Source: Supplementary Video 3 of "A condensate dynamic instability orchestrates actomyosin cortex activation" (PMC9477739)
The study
The authors ask how the first active, tension-generating actomyosin cortex, the layer beneath the cell membrane, is organised as C. elegans oocytes mature. They isolate oocytes from the mother, which can mature without fertilization, and image near the membrane using a TIRF microscope under highly inclined illumination (HILO).

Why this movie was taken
It belongs to the description of which molecules are present in dense protein assemblies at the cortex, which the authors call cortical condensates. One oocyte is shown in a single merged panel, with no RNAi or drug treatment named. Magenta is LifeAct::mKate, labelling F-actin; green is endogenously tagged WSP-1::GFP, the worm N-WASP, which promotes branched actin nucleation through the ARP2/3 complex. Overlap of the two colours looks pale or white. The printed clock (min:s) runs from 00:00 to 05:49 over 350 frames, so about 1 s per frame. The caption does not say what event time zero marks. Scale bar 10 µm.

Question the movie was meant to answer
Where and when do F-actin and WSP-1 appear at the cortex relative to each other, and how does their distribution change while the cortex forms?

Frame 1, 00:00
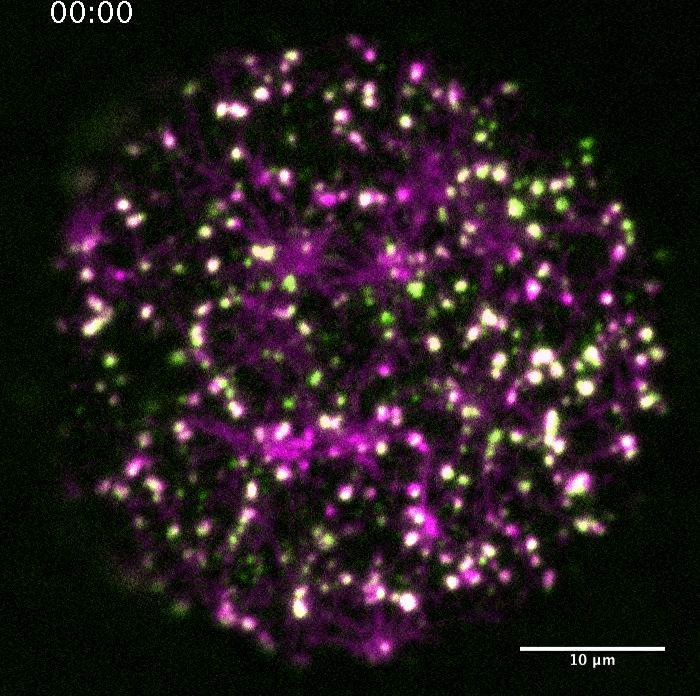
The oocyte is building its first contractile cortex, the thin actomyosin layer under its membrane that will later carry tension, and at 00:00 it already holds much of its F-actin and WSP-1 in separate small assemblies. In other systems, N-WASP is switched on at membranes, typically by Cdc42 and phosphoinositides, and activates ARP2/3, which branches new filaments off existing ones; myosin II can then pull on the resulting network. Neither ARP2/3 nor myosin is labelled here, so the movie can test only how actin and its upstream nucleation promoter come and go relative to each other.

Hundreds of micron-scale or smaller puncta are spread across the imaged cortex. Many contain both LifeAct and WSP-1, but some are dominated by WSP-1 and others by F-actin. This mixture probably means that the assemblies sit at different stages of an unsynchronised cycle, perhaps with WSP-1 arriving first and actin outlasting it, though one frame cannot give the order, and fixed differences in composition would look the same. Between the puncta, F-actin also forms a fainter, uneven meshwork with star-like and band-like concentrations containing little WSP-1, so filaments there may be made by another nucleator, such as a formin, or have outlived their WSP-1.

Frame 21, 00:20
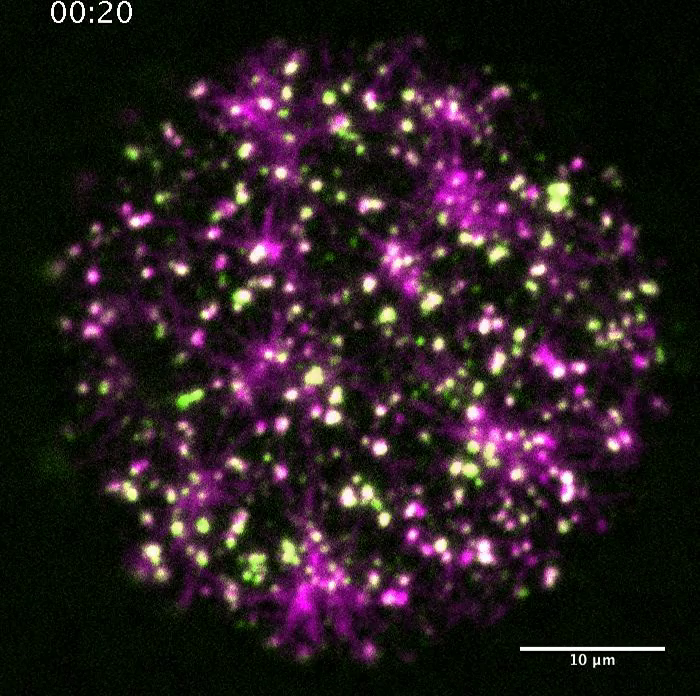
The oocyte is turning over its cortical assemblies one by one, and their order fits a WSP-1-first cycle. Near the cell centre, two WSP-1-dominated puncta brighten and gain LifeAct over roughly 10–20 s, while elsewhere mixed puncta lose WSP-1 and become F-actin-rich. This strengthens the earlier suggestion of unsynchronised stages over fixed compositions. WSP-1 probably recruits and activates ARP2/3, and the resulting branched actin may help end WSP-1 accumulation, though only the order is visible. Near one edge, WSP-1 has newly gathered in clusters with little actin, as expected for early stages.

The meshwork between puncta remodels just as fast but separately. The F-actin band in the lower half fades within about 7–10 s, while star-like concentrations build elsewhere. Many puncta near the lost band stay roughly in place, so local filament assembly and disassembly probably contribute more than bulk flow. These foci resemble the pulses that RhoA, formin and myosin drive in C. elegans embryos, but none of those is labelled here.

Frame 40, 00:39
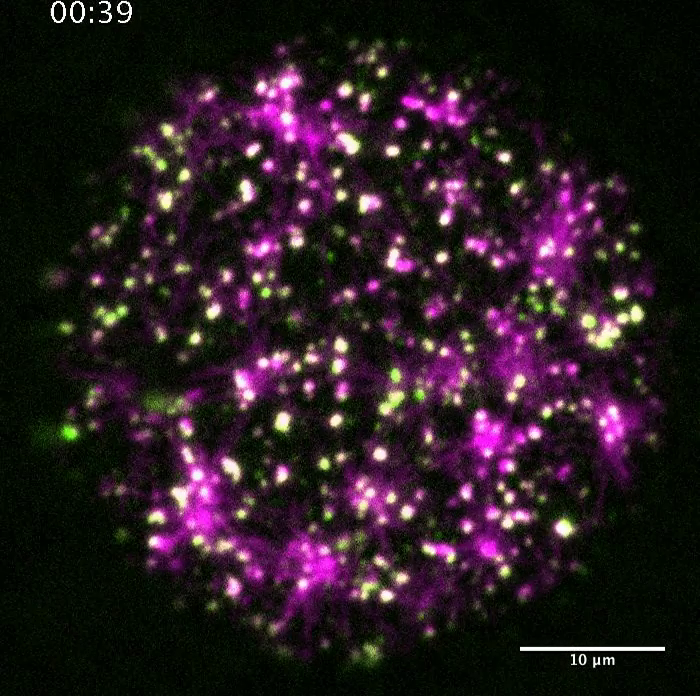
The oocyte's cortical assemblies are now running through the late half of their cycle and disappearing, which strengthens the view that they are transient. Near the cell centre, three WSP-1-rich puncta lose WSP-1 first, pass through an F-actin-dominated stage and then fade over about 15–20 s. Their branched network is probably no longer being renewed, so depolymerisation wins. Replacements form at the same time: small, WSP-1-dominated puncta gather below the new F-actin focus near the right edge, so the population persists although its members do not.

That focus builds from diffuse filaments within about 10 s, while an older one beside it weakens. Another, toward the lower right, tightens from a loose patch into a compact, actin-rich mass with little WSP-1. Most puncta around it move inward, but by only about 0.2 µm on average and 0.5 µm at most in 13 s. Unlabelled myosin is therefore probably pulling weakly, while local assembly and loss at the edges do most of the tightening. WSP-1 stays punctate, consistent with separate control of the meshwork.

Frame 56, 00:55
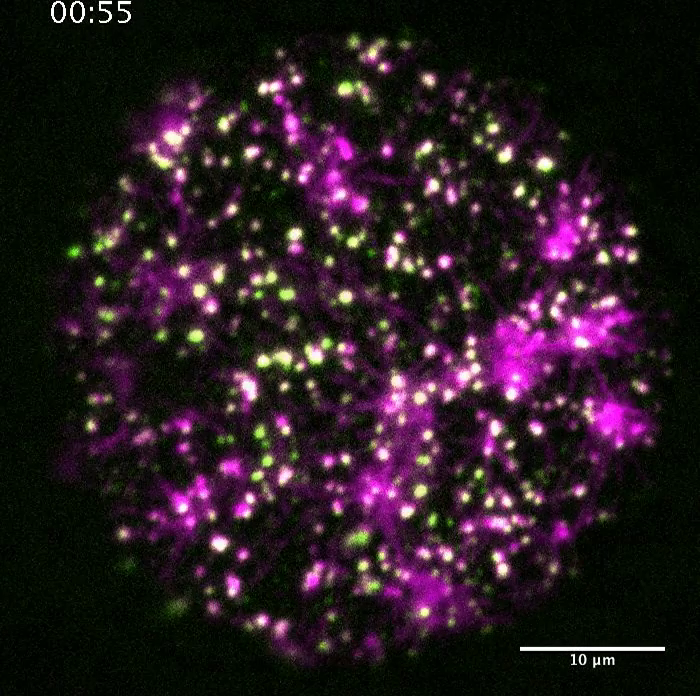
The oocyte is now relocating its F-actin meshwork: some foci grow while others dissolve within about 15 s, as expected for pulses rather than permanent structures. The diffuse patch right of centre thickens into a large focus, and dense F-actin spreads over the WSP-1-rich cluster beside it. The compact mass I noted earlier shrinks to a thin streak, so its tightening did not lead to a stable structure. Most puncta around the large focus move inward as filaments thicken, by about 0.3 µm on average and no more than 0.6 µm in 13–15 s. The cortex there probably contracts, perhaps through unlabelled myosin, but such small shifts leave local assembly as the main source of the added F-actin.

Individual assemblies keep to the WSP-1-first order. The central WSP-1-rich cluster becomes more F-actin-rich, and a bright mixed punctum at lower right gives way, between 00:44 and 00:50, to an F-actin-dominated one in almost the same spot. New WSP-1-rich puncta appear left of centre. Inside the growing foci, overlying meshwork also adds LifeAct signal, so actin gain there is weaker evidence for the cycle.

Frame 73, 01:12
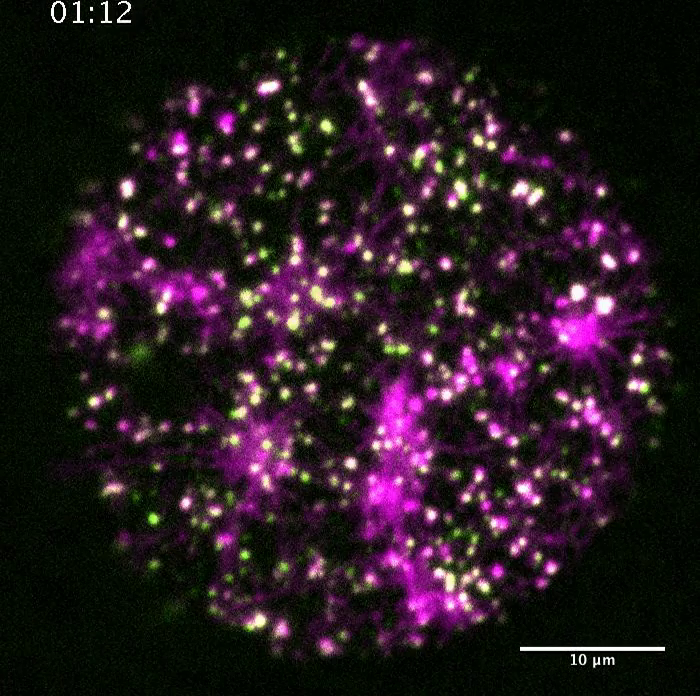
The oocyte's F-actin foci are now moving through their cycle out of step. Right of centre, the large focus I saw thicken loses its outer filaments first and shrinks over about 15 s to a small core in nearly the same spot. The focus beside it condenses from a broad patch into a compact mass with radiating filaments. Most puncta around it shift inward, by up to about 0.7 µm in 14 s, so local contraction, perhaps by unlabelled myosin, has some support, although shifts this small cannot gather the whole patch and filament turnover must contribute. New foci build at the left edge and lower left, and the central one thickens.

WSP-1 still gathers independently. Just above the central focus, a WSP-1-dominated punctum appears around 01:04, brightens, and forms a close pair with some LifeAct by 01:12. Little meshwork covers it, making it cleaner evidence for WSP-1 first. The WSP-1-rich cluster at lower left also gains LifeAct, but a growing focus overlies it.

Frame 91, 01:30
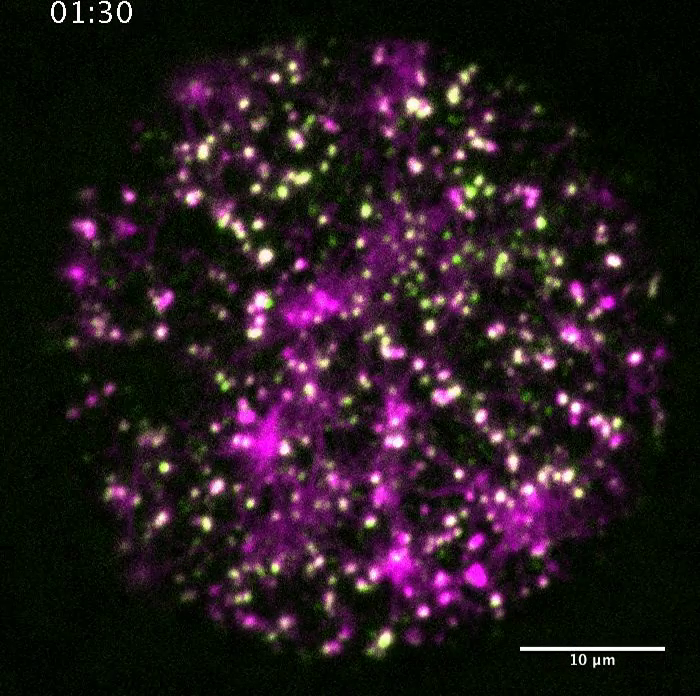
The oocyte is carrying individual assemblies through nearly the full WSP-1-first sequence. The WSP-1-dominated pair above the central focus, first seen around 01:04, gains LifeAct and becomes one elongated mixed body by about 01:24; by 01:30 one end is F-actin-dominated while its neighbour keeps WSP-1. The cluster at lower right likewise shifts from WSP-1-rich through mixed to F-actin-rich puncta. Little meshwork covers the pair, so overlying filaments cannot easily explain its change. Branched actin probably outlives the WSP-1 that promoted it, perhaps by displacing or inactivating it.

The meshwork pulses continue out of phase. The central focus narrows to a thin, broken streak, but puncta around it move inward no more than elsewhere in the cortex, so filament loss explains its narrowing best. The lower-left focus behaves differently: the puncta around it move inward as it condenses by about 01:21–01:24, which favours local contraction, perhaps by unlabelled myosin, and it then begins to shrink. The right-edge focus dissolves. A new one builds at lower right from about 01:24, with WSP-1 still confined to puncta.

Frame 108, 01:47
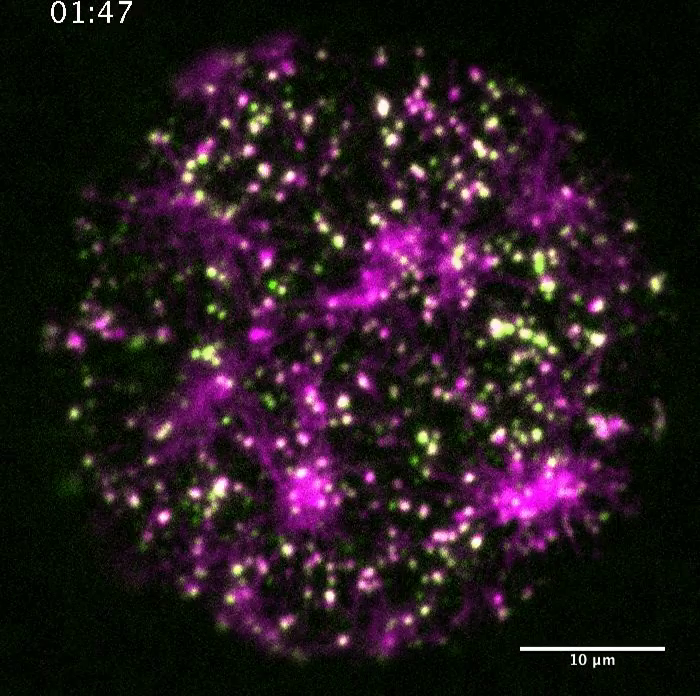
The oocyte is replacing one actomyosin-like pulse with another beside it. The lower-left F-actin focus thins to a streak by about 01:44, while the faint patch just below gathers filaments and condenses into a compact mass by 01:47. Mixed puncta around that mass draw only slightly closer, so local assembly and loss of outer filaments probably dominate. Contraction is clearer at lower right, where the focus that began near 01:24 becomes a dense mass with radiating filaments: almost every punctum around it moves inward, by 0.3 µm on average and up to 0.6 µm in 11 s, perhaps pulled by unlabelled myosin. A further focus builds at upper centre. The bottom-centre focus loses half its F-actin by about 01:38 and is gone by about 01:44.

One isolated assembly near the centre gives a clean view of the cycle's end: a mixed pair loses WSP-1 by about 01:38–01:41, stays briefly as an F-actin-only punctum, then vanishes by 01:47. Actin therefore outlasts WSP-1 there by only several seconds, which suggests that the network needs continued nucleation. WSP-1-rich clusters meanwhile strengthen right and left of centre, outside the foci, again separating WSP-1 recruitment from the meshwork pulses.

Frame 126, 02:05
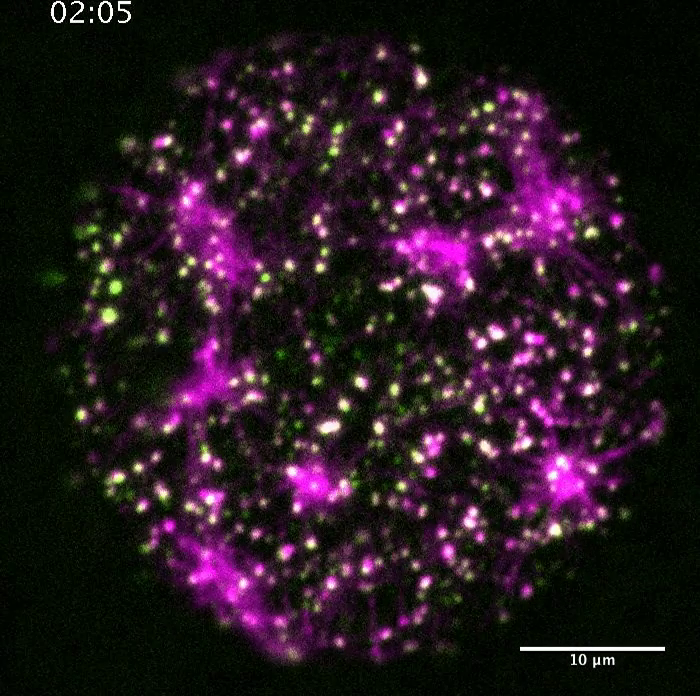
The oocyte is taking neighbouring assemblies through the WSP-1-first cycle almost together. The WSP-1-rich cluster right of centre becomes mixed by about 01:56 and F-actin-rich by 02:05, with little meshwork above it to confuse the reading. A separate group below centre gathers WSP-1 until about 01:56–01:59, then loses it within roughly 6 s, leaving smaller, F-actin-rich puncta. This local synchrony suggests that neighbours were started together, perhaps by a shared upstream signal such as Cdc42, although the cortex as a whole stays unsynchronised. Faint WSP-1-dominated puncta appear in the filament-poor centre, probably the next generation.

The foci keep giving good evidence for contraction. Mixed puncta below the upper-central focus draw together into a bright body as its tail disappears. The lower-right mass condenses into a star with puncta at its core, and nearly all puncta around it move inward, by up to about 0.7 µm in 15 s. Unlabelled myosin is the likely motor, with filament loss contributing. New foci thicken at the lower-left and upper-right edges, so pulsing continues.

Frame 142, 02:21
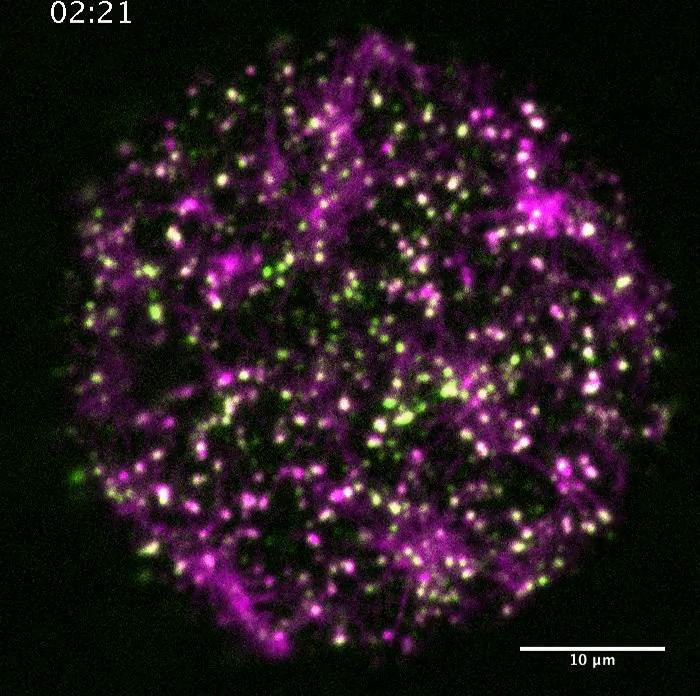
The oocyte is clearing one generation of F-actin foci while new ones start elsewhere, as expected if RhoA-type pulses leave a refractory period, though RhoA is unlabelled. The focus right of and above centre disperses by about 02:16. The compact mass below centre breaks up into F-actin-rich puncta, and the lower-right star shrinks to a few puncta. Fresh meshwork thickens at upper centre and bottom centre, where filaments were sparse. Puncta outlast the dissolving foci, so the two structures probably have separate lifetimes. The upper-right focus instead condenses.

WSP-1 now fills the filament-poor centre with small, WSP-1-dominated puncta, supporting my guess that the faint ones were the next generation. Just below and right of centre they enlarge into elongated bodies by 02:16–02:21, perhaps merged neighbours. Nearby, the mixed elongated body loses WSP-1 by 02:13, turns F-actin-dominated and fades by 02:21. One WSP-1-rich punctum left of centre, bright from 02:13, still has little LifeAct at 02:21, so the lag before actin varies.

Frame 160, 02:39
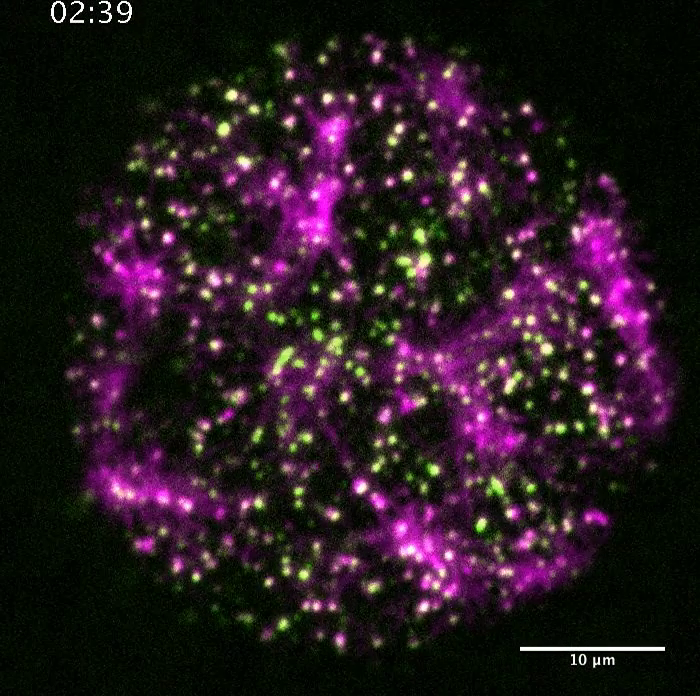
The oocyte is carrying its enlarged WSP-1 body through the handover to F-actin. The elongated WSP-1-rich body below and right of centre stays bright until about 02:30, breaks up by 02:33 as LifeAct appears, and leaves a small F-actin-dominated remnant by 02:39. Little meshwork covers it at the switch, so larger bodies seem to follow the same order; its breakup suggests several assemblies finishing together. WSP-1 meanwhile gathers into a new cluster above it, around older mixed puncta, and into an elongated body left of centre, so recruitment continues.

The meshwork has moved to a new set of pulses, several condensing at once. The lower-left focus dissolves by about 02:30 and the upper-right one by 02:36, while dense F-actin builds along the right edge and lower-left flank. The upper-central meshwork narrows from a broad patch into a dense mass, probably through assembly plus contraction by unlabelled myosin. Replacement beside fading foci fits local refractoriness but does not prove it.

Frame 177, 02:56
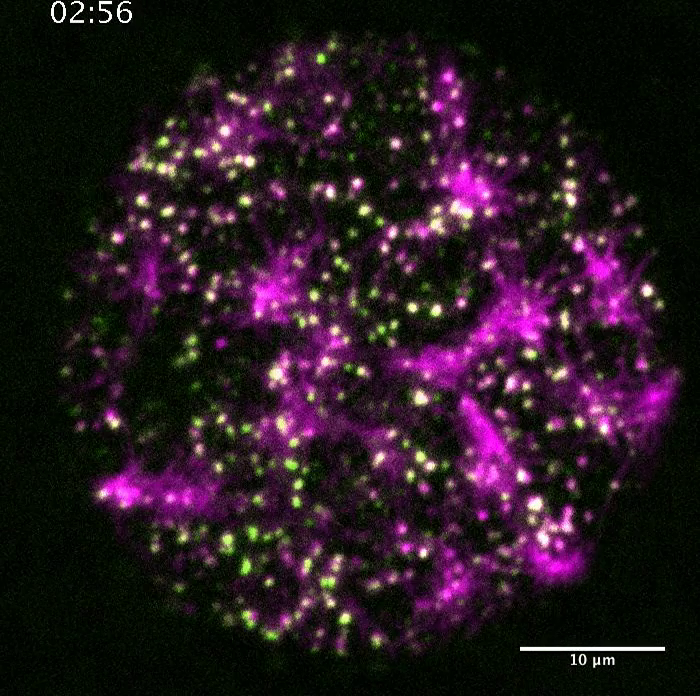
The oocyte is carrying neighbouring assemblies through birth and handover in a filament-poor patch, where the order is easy to read. Above and right of centre, the WSP-1 cluster I noted at 02:39 becomes mixed by about 02:42–02:45, leaves F-actin-dominated puncta by 02:48, and is nearly gone by 02:56. Just below it, faint WSP-1 gathers into a bright punctum by 02:45–02:48, gains LifeAct by 02:50 and is F-actin-rich by 02:56. A new WSP-1 generation also fills the lower left.

The meshwork thickens right of centre into a Y-shaped network by about 02:48, then separates by 02:53 into a band and a tapered, spindle-like bundle. Tension from unlabelled myosin could have pulled it apart, but filament loss at the junction would look similar. Near the new upper-right focus, mixed puncta crowd together along one flank, which again favours contraction. The upper-central focus fades while a neighbour builds below it, so pulses keep relocating.

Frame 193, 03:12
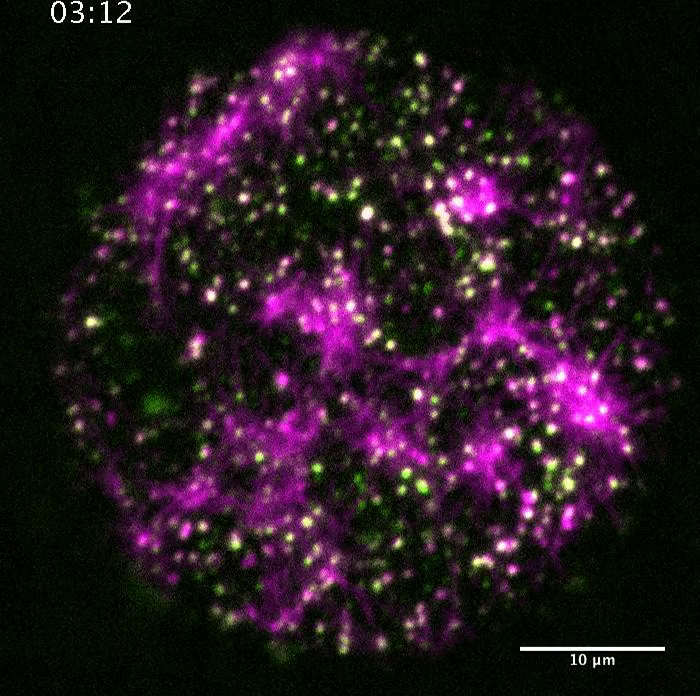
The oocyte is dissolving its right-of-centre F-actin structures while starting new pulses beside them. The spindle-like bundle loses its free upper tip by about 03:04–03:07, leaving a patch at its lower end that shrinks by 03:12. Neighbouring puncta hardly move, so filament loss probably explains this better than tension-driven recoil, weakening my suggestion that the network was pulled apart. The band above thins to a strand. Toward the right edge, filaments instead thicken around mixed puncta into a dense, radiating focus, and F-actin builds an arc along the upper-left edge, while the lower-left streak disperses into broader meshwork.

At lower right, bright mixed puncta become F-actin-dominated almost in place by 03:09–03:12 as the adjacent focus fades, so meshwork is unlikely to supply their actin. WSP-1-rich puncta gather beside them, probably the next generation. A broad, LifeAct-poor WSP-1-channel patch at left persists from about 03:01; it may lie below the cortex or be autofluorescent, so it is poor evidence against the cycle.

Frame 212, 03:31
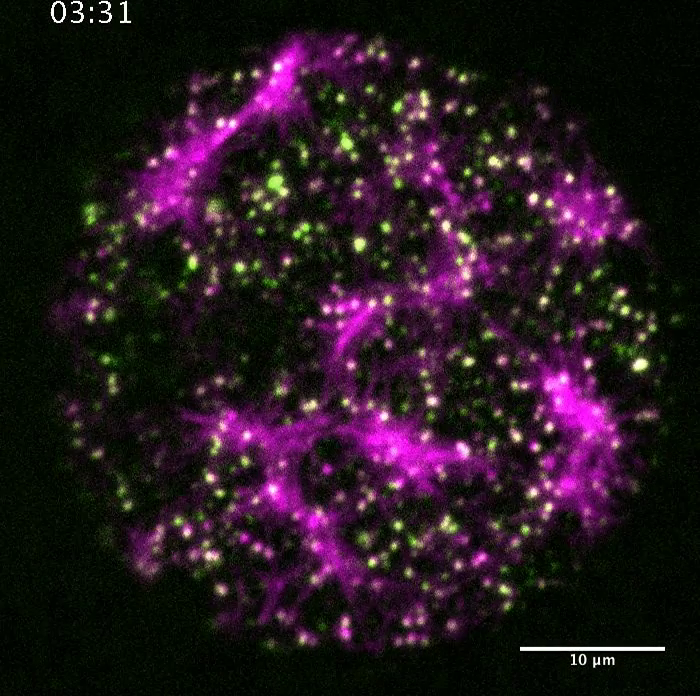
The oocyte is gathering diffuse meshwork into bundled structures, which suggests alignment under tension. Along the upper-left edge, the F-actin arc narrows by about 03:22 into a dense bar with splayed ends. Below centre, scattered patches join by 03:25–03:31 into a branched band, and the central focus shrinks to a curved strand with puncta crowded at its tip. Unlabelled myosin could align these filaments, but crosslinking and loss of surrounding filaments could do the same. The upper-right-of-centre focus disperses while a neighbour builds nearer the edge.

One isolated mixed punctum above centre loses WSP-1 by about 03:18, is F-actin-only at 03:22 and is gone by 03:28. About 2 µm below it, a WSP-1-rich punctum brightens from 03:22 and gains LifeAct by 03:31. The lower-right WSP-1 generation also becomes mixed by 03:18–03:22, then fades, although spreading meshwork partly covers it. The broad WSP-1-channel patch at left disappears, so it was transient, which makes a fixed autofluorescent body less likely.

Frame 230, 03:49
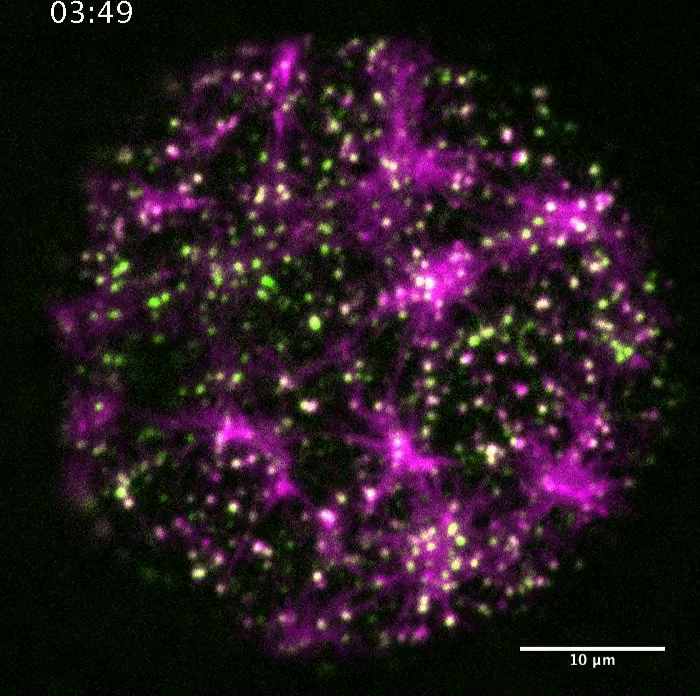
The oocyte is contracting one focus while dissolving its bundles. Right of and above centre, loose meshwork thickens and mixed puncta crowd along its flank into a bright cluster by about 03:43. Most puncta around it move inward, by up to about 0.7 µm in 13 s, much as at earlier foci, so unlabelled myosin probably pulls them in, although some brightening could be new assembly. The upper-left bar instead loses its middle by about 03:43, leaving a thin strand and a small patch near its former ends; without clear recoil, filament loss explains this best, so its alignment is weak evidence for sustained tension. The band below centre also separates, its right part condensing into a small star.

In the filament-poor area below the contracting focus, a bright mixed punctum loses WSP-1 between about 03:37 and 03:43, stays F-actin-only at 03:46 and shrinks by 03:49. WSP-1 meanwhile gathers there in curved clusters with little F-actin, probably starting another generation. A bottom-centre WSP-1 group gains LifeAct too, but thickening meshwork overlies it.

